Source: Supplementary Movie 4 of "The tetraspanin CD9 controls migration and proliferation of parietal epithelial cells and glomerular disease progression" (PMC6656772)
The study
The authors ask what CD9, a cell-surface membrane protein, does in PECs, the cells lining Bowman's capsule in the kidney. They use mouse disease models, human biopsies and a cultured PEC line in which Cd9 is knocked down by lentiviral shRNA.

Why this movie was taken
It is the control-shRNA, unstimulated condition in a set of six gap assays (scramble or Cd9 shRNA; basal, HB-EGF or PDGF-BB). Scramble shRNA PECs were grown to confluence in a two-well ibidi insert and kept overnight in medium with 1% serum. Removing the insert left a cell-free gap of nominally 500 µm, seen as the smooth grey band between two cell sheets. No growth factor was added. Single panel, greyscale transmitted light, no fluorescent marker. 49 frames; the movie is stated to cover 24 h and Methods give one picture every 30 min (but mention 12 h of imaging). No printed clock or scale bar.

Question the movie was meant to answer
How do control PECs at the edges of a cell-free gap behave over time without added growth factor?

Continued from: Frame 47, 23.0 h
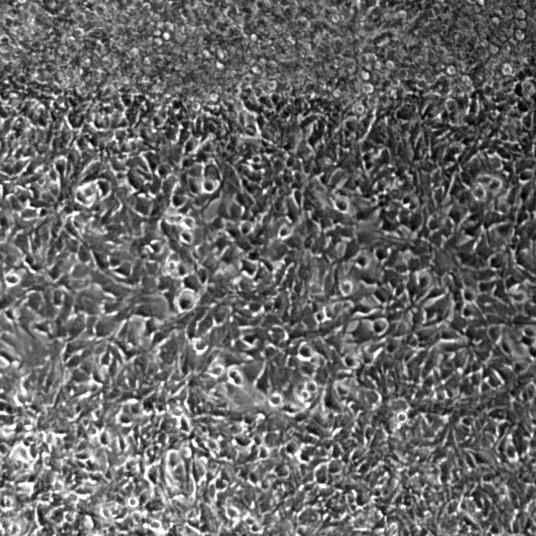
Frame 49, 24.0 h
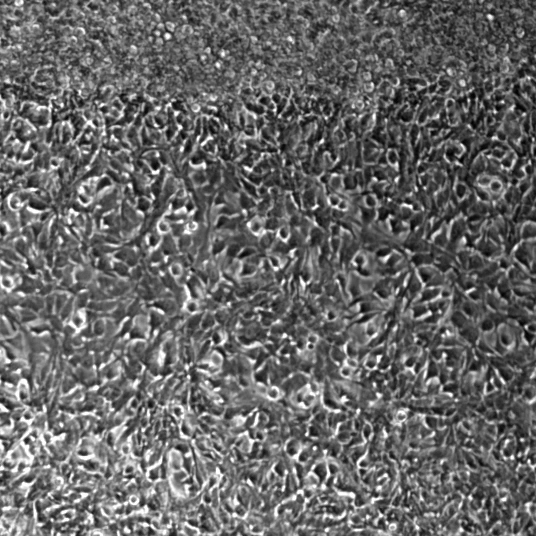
By the end of the film, the PECs fill the former gap as a mobile, dividing cover, still without added growth factor. Closure took roughly 10 h if the 24 h timing is right; residual serum or self-secreted factors may contribute, and this movie alone cannot show what CD9 adds. The cells barely move between the last two frames, which look only minutes apart, so this is a short final interval rather than a halt.

Below and right of mid-gap, a rounded cell becomes two touching bodies by 23.5 h, probably another mitosis. The large round cell left of centre instead becomes a smaller round body without a clear pair, so the suspected division is unproven. The upper-right cluster still shares one broad outline, and the bodies above left of centre remain compact, so incomplete separation, multinucleate cells or dying cells remain possible.

Toward the lower sheet, loosely converging processes sharpen into a star, while the focus right of centre becomes an oblique bundle. Strands also cross the shrinking lower-left smooth area. Confluence has therefore redirected crawling and pulling into local rearrangement. Each step hardly alters density, but the former gap is modestly more packed than soon after closure.

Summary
Two resting PEC sheets suddenly gain free space, and the edge cells respond by crawling into it, probably through Rac-driven protrusion and integrin grip. Both margins start nearly straight and quiet (0 h). They begin moving within about half an hour and narrow the gap by roughly a quarter by 3 h, near 20 µm/h per side. The advance then quickens to over 30 µm/h per side, covering about two thirds of the gap by 6 h, as the connected front breaks into fingers and detached single cells. These scouts make the first contacts at about 7 h. Cells cover about 95% of the gap by 8.5 h and nearly all of it by 10 h. Contact then redirects motility rather than ending it: cells swap neighbours, spread and retract, and draw into temporary star-shaped foci until the end. Rounded cells become pairs and most flatten again, so division adds cells, especially after closure. Density changes little between neighbouring time points, but the former gap packs modestly tighter from 12 to 24 h, so slow infilling continues.

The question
The movie answers this clearly for this one field. Without added growth factor, control PECs leave rest early, speed up, migrate from both edges, bridge the gap by 8.5 h and nearly close it by about 10 h (frames at 0, 3, 6, 8.5 and 10 h), then keep moving and dividing (11.5–24 h). Migration probably dominates closure, because few divisions are evident before it. In the companion films, control cells given HB-EGF or PDGF-BB close about an hour or more sooner, whereas unstimulated Cd9-shRNA cells advance at a steady 16–17 µm/h per side, still have about a third of the gap open at 10 h, and leave holes at the end. This fits work in MDCK cells, where losing CD9 slows collective migration (PMC8784505), but one film per condition cannot establish an effect. Absolute rates depend on the 24 h timing, which the Methods' mention of 12 h leaves uncertain. Residual serum or self-secreted factors may also drive the movement.

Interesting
First, strands repeatedly converge into stars that last from half an hour to a few hours while their arms change (13.5–24 h). They could be shared traction points, or chance overlaps of crawling cells. I am moderately sure they recur and unsure they bear force. Traction force microscopy with labelled actin and cadherin, plus myosin inhibition, would test this.

Second, division continues in a closed cover, with three pairs close together at 18 h. Free space may have released cells from contact inhibition, with a delay. Most pairs flatten within half an hour, but a few keep two or more bodies in one outline for 1.5 h to over 3 h, suggesting failed separation, multinucleate cells or dying cells. I am confident of several mitoses, but not of a raised rate. EdU, a nuclear reporter and an uncut monolayer would test it.

Third, the far upper sheet stays densely granular, with its boundary barely moving from 11.5 to 24 h. Recruitment may reach only a limited depth, perhaps because those cells are multilayered or strongly adherent. The Cd9-shRNA film also has such a zone, so it is probably not tied to CD9. I am fairly sure of the boundary, but not of its cause. Confocal sections and nuclear tracking by distance from the edge would help.

